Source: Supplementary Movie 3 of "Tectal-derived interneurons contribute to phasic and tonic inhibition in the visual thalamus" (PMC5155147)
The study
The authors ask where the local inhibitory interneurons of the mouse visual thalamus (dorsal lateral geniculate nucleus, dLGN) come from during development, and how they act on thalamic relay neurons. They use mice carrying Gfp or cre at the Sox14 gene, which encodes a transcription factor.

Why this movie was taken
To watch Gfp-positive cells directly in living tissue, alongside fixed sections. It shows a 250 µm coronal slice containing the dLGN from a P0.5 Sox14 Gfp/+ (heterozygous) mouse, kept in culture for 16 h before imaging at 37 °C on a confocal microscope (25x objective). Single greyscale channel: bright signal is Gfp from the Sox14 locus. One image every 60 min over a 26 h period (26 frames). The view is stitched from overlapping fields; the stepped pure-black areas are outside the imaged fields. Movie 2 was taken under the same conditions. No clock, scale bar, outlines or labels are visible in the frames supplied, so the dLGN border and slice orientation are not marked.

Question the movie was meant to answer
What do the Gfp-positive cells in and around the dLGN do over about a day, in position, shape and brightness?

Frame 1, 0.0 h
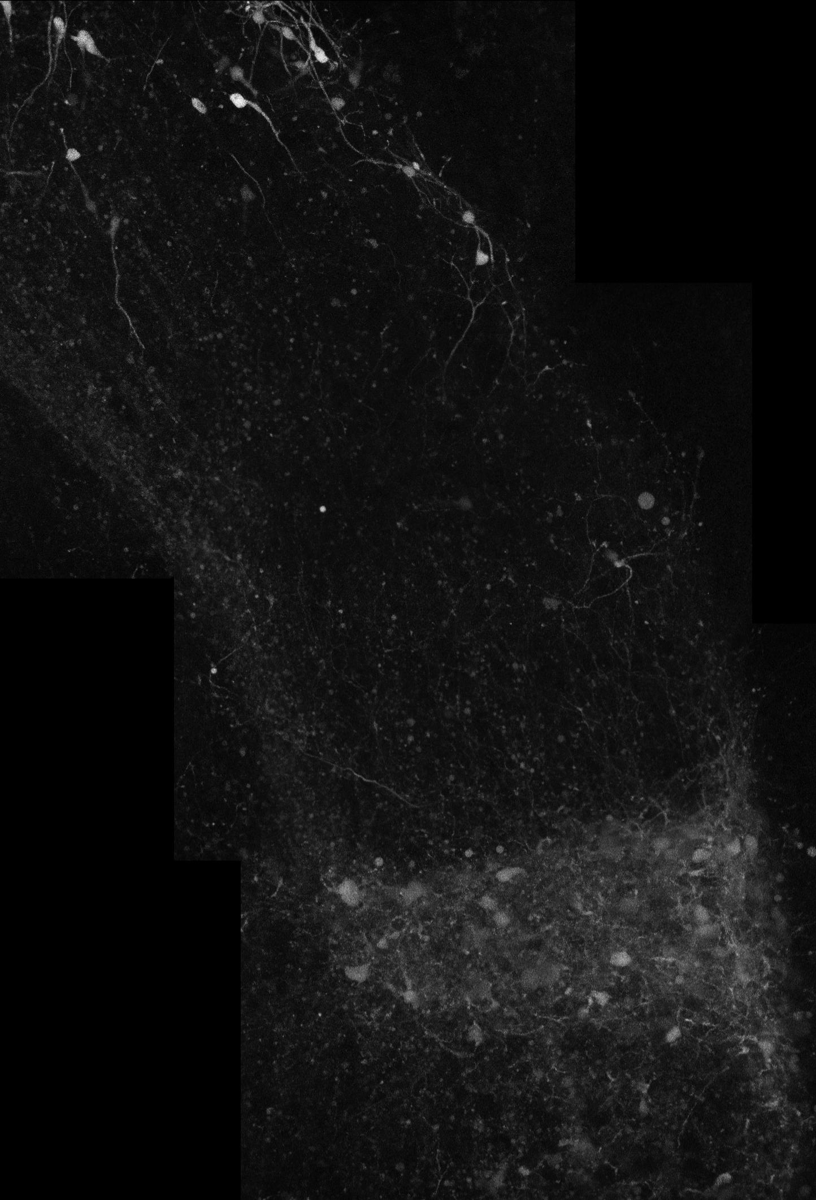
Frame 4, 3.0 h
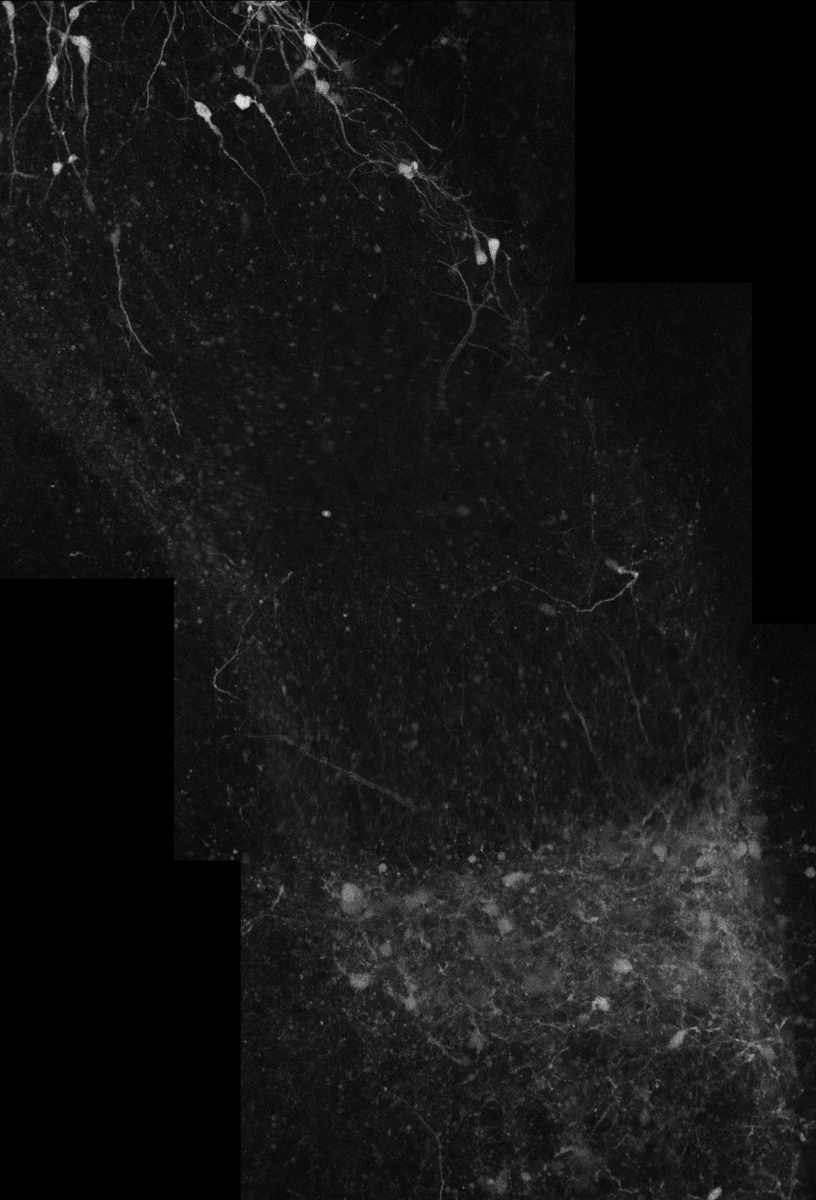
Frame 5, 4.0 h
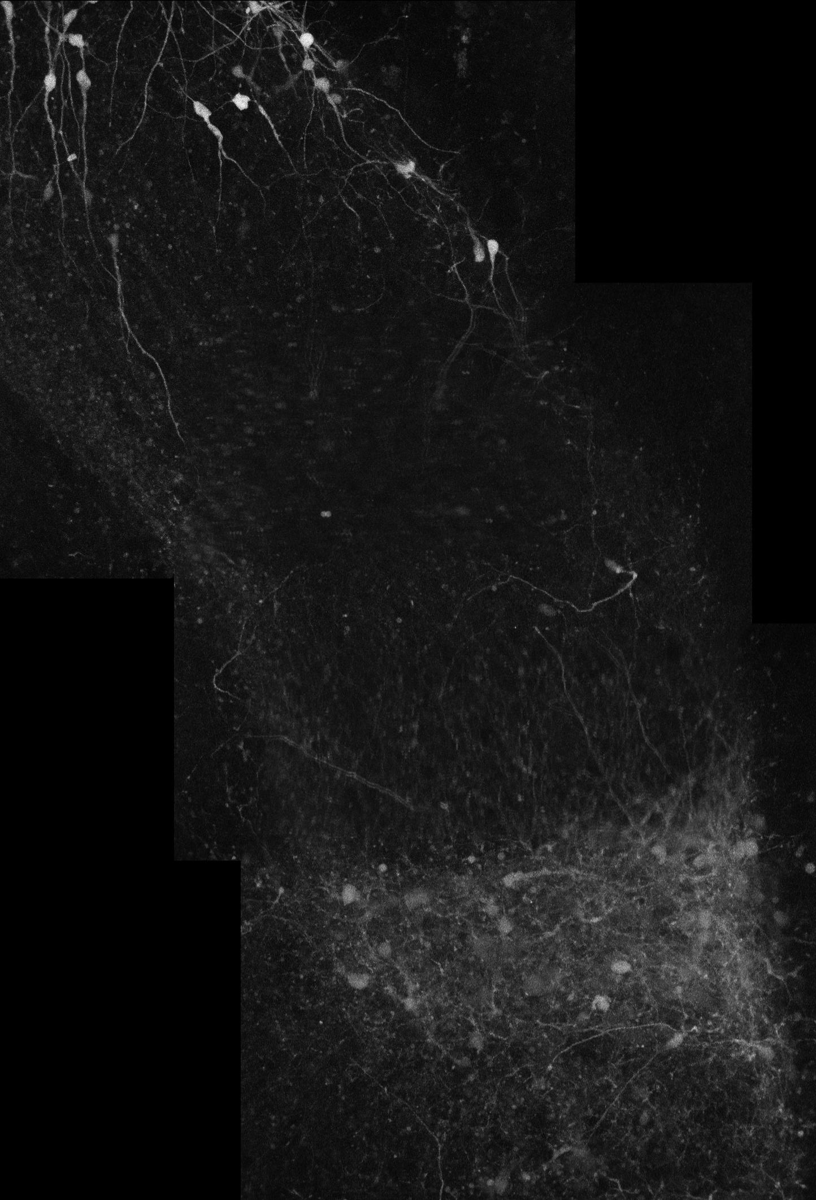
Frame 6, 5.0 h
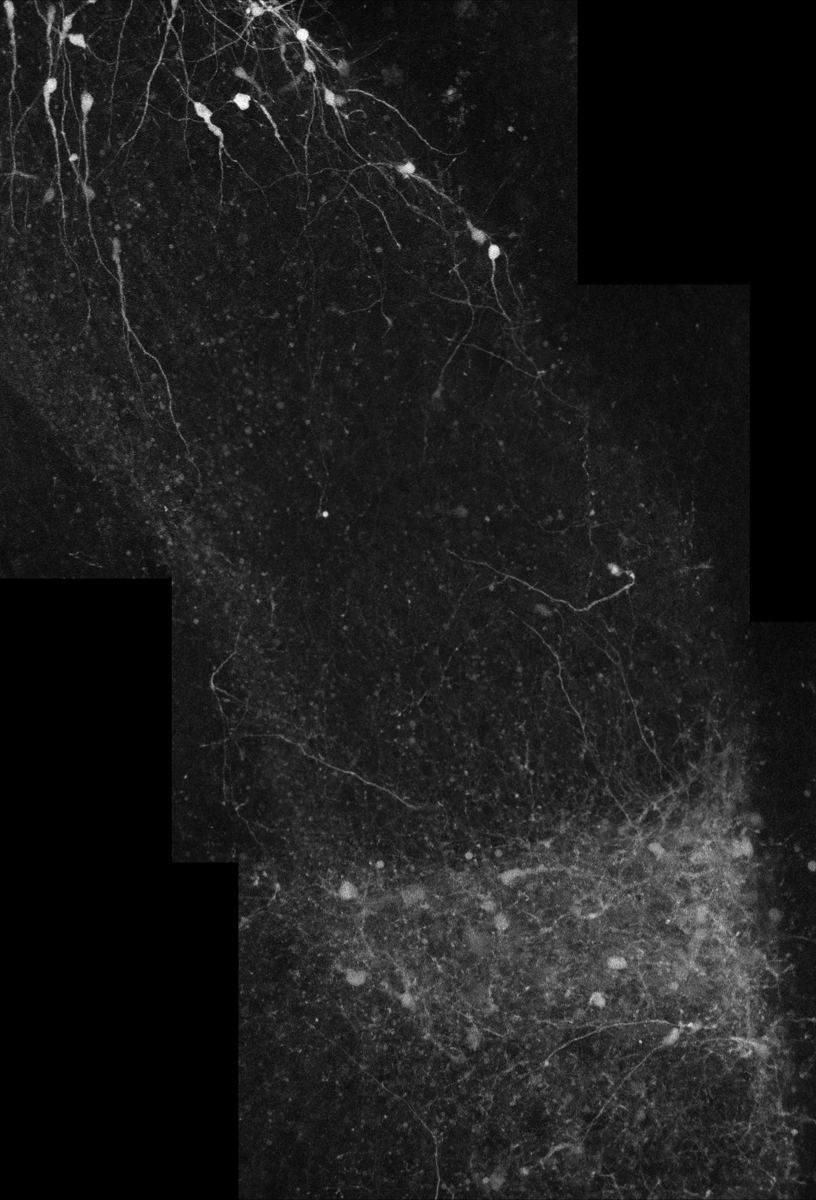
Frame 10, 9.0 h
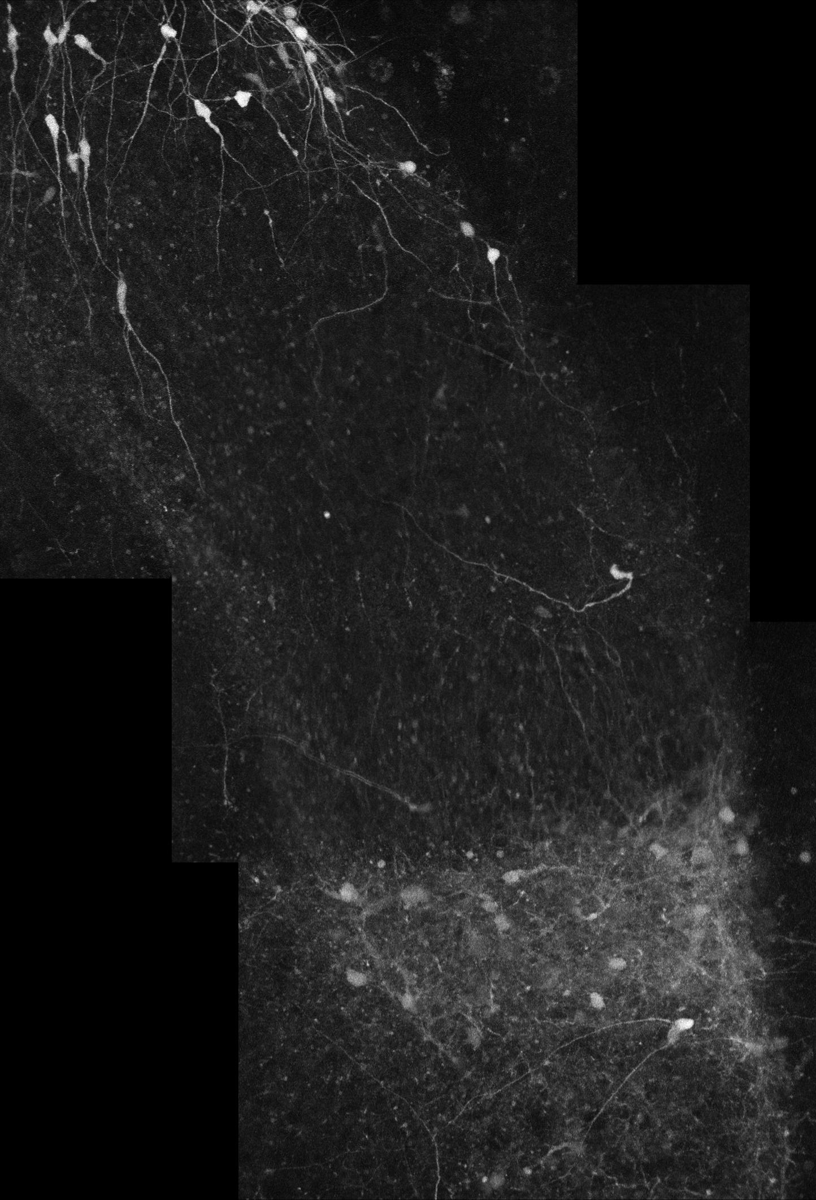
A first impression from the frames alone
A cell already inside the target sheds branches, keeps one process directed back toward the entry side, then shifts its soma around a bend. Seen: several short branches at 0 h give way to one dominant hooked process by about 5 h. That process extends toward the territory from which other cells enter until about 9 h. The bright bulb holds still until 20 h, then moves to the bend by 21 h and the hook is lost. Inference: if the bulb is a soma, this is multipolar-to-unipolar polarisation followed by a nuclear step, with a heading unlike that of the incoming cells. That could mean turning or local dispersal after arrival rather than simple dorsal-to-ventral travel. A relay or IGL neuron sorting its arbor is an alternative.

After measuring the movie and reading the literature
Lone cell picks a branch, then rounds up
In a slice of newborn mouse visual thalamus, one isolated cell dropped its small branches and grew a single long arm towards the inner side, but its body then shifted by only about one cell width, rounded up, and the base of the arm faded.

First, what could not be tested: there is no nuclear, centrosome or axon marker and no depth information, so a nuclear step and post-arrival turning remain unproved. The case rests on one cell.

Sox14-GFP marks young inhibitory interneurons that enter the mouse dLGN around birth, mainly from its dorsal side. The first reader proposed that an isolated cell near the outer margin became unipolar, pointed back toward the entry side and stepped round a bend.

The shape changes are real. A dim body with several neurites at 0 h keeps mostly one by 14-21 h, although the ring count rises again at 8-9 h. One process lengthens to about 9 h and stalls; an upper branch replaces a downward-curving one. After hours with little movement, the bulb and hook shift 8.8 px between 20 and 21 h. That is the one outlier among 20 steps (the rest 0.6-2.7 px), with a still neighbour.

Several measurements go against the reading. The process runs mainly medially, 25 degrees above the medial axis, a direction present in the paper's histograms. The shift points laterally, and net movement is about 18 px, roughly 11 um on an inferred scale. Bright area falls by about 40% around the shift, so the body is also rounding. The process base fades to 11-20 grey levels at 23-24 h, then partly recovers. Of 8 cells measured in two movies, 2 end with a weak process base, both in Movie 3; 6 keep theirs. General bleaching is therefore excluded, but injury, retraction and loss of focus are not.

In Movie 2, one cell switches branch, carries its soma round the bend and travels along the new branch. Branch choice followed by soma movement thus occurs in 1 of 1 other time-lapse movies, in a cell chosen by eye. Of 3 such cells picked, only that one clearly travels.

The paper plots such headings and suggests that some cells refine their position; the passages read do not describe branch choice. Figure 4d shows Movie 2, and Supplementary Figure 1 is not about this experiment. The nearest paper is on cortical interneurons, where branch splitting, swelling and soma movement are standard. A stationary multipolar stage before one long process is also known there.

I conclude that this is a thalamic example of known young-neuron behaviour: branch choice, then a short shift with rounding. Dispersal after arrival is not excluded, but I give the novel version about 10%. A nuclear label, full z-stacks and an unselected survey of deep cells would decide it.

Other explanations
1. Stalled or injured cell rounding up and retracting its process in the slice (about 30%; compatible with the first part of the main reading). For: rounding with loss of bright area at the step, stump near the soma, and the lower-right cell's original process at 25 px falls from 71-93 (frames 12-14) to 12-28 (frames 23-26). So 2 of 8 measured cells end with a weak process base (target, lower right; both Movie 3). Against: the other 6 keep 48-120 at their last reading, so slice-wide bleaching is excluded; the bulb stays bright; the base partly recovers at frame 26.
2. Settled neuron growing an axon or dendrite (about 20%). For: nearly still soma, several neurites then one about 150 um process, as reviewed for settled cortical interneurons. Against: tip stalls near frame 10; base later fades. No axon marker.
3. The link leaves the imaged depth, giving a false gap (about 15-20%). For: focus or acquisition changed at frame 6, partial recovery at frame 26, and dips at frame 24 in 3 of 4 Movie 2 cells. Against: bulb and distal process stay visible. No z data.
4. Relay or IGL neuron sorting its arbor (about 8%): not testable with one GFP channel.
5. Drift or splice as the cause of the step (under 3%): neighbour still. 
Percentages overlap, since 1-3 can hold with part of the main reading.

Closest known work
Nearest: PMC7642122 (opened): cortical interneurons split growth cones, extend and retract side branches, form a swelling, then move the soma. Same sequence; differs in region, explant culture and much shorter intervals. 
PMC4389351 (opened, review): settled cortical interneurons become multipolar, stop translocating, then extend one long process, others reaching 150-200 um and failing. Very close to the non-migratory reading; cortex.
PMC5155147 (opened; source): same cells and slices; headings and entry reported, not this cell.
PMC3236753 (opened): multidirectional migration in neonatal cortex; there somata travel.
PMC11412908 (opened): polarity reversal and reorientation; cortex, mutant constructs.
PMC7906600 (opened): dLGN (LGd) leading-process orientations in fixed tissue, stated as dominant medio-lateral; no live branching in passages read.
PMC9640189, PMC13277502 (opened, passages): recruitment and density of dLGN interneurons; not this behaviour.
Golding et al. 2014 (cited there) was not found by search and not read. 
Left as new: only the setting, a live thalamic example, 1 target cell plus 1 clearer Movie 2 cell.

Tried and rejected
Drift or splice for the step: rejected (neighbour under 1 px). Step as an artefact of the bulb mask: tested with the whole bulb-plus-hook mass; still 8.8 px, but with loss of area, so translation alone is also not supported. Gain change alone for the brightening: unlikely, focus not excluded. Bleaching for process loss: rejected, 6 of 8 cells keep theirs. Process loss as a general end state: not supported (2 of 8). Heading unlike other cells: weakened by Fig. 4c. Ring count after frame 6: noisy, not used alone. Contact with a descending dorsal process near (440,545) from frame 21: may be overlap in projection.

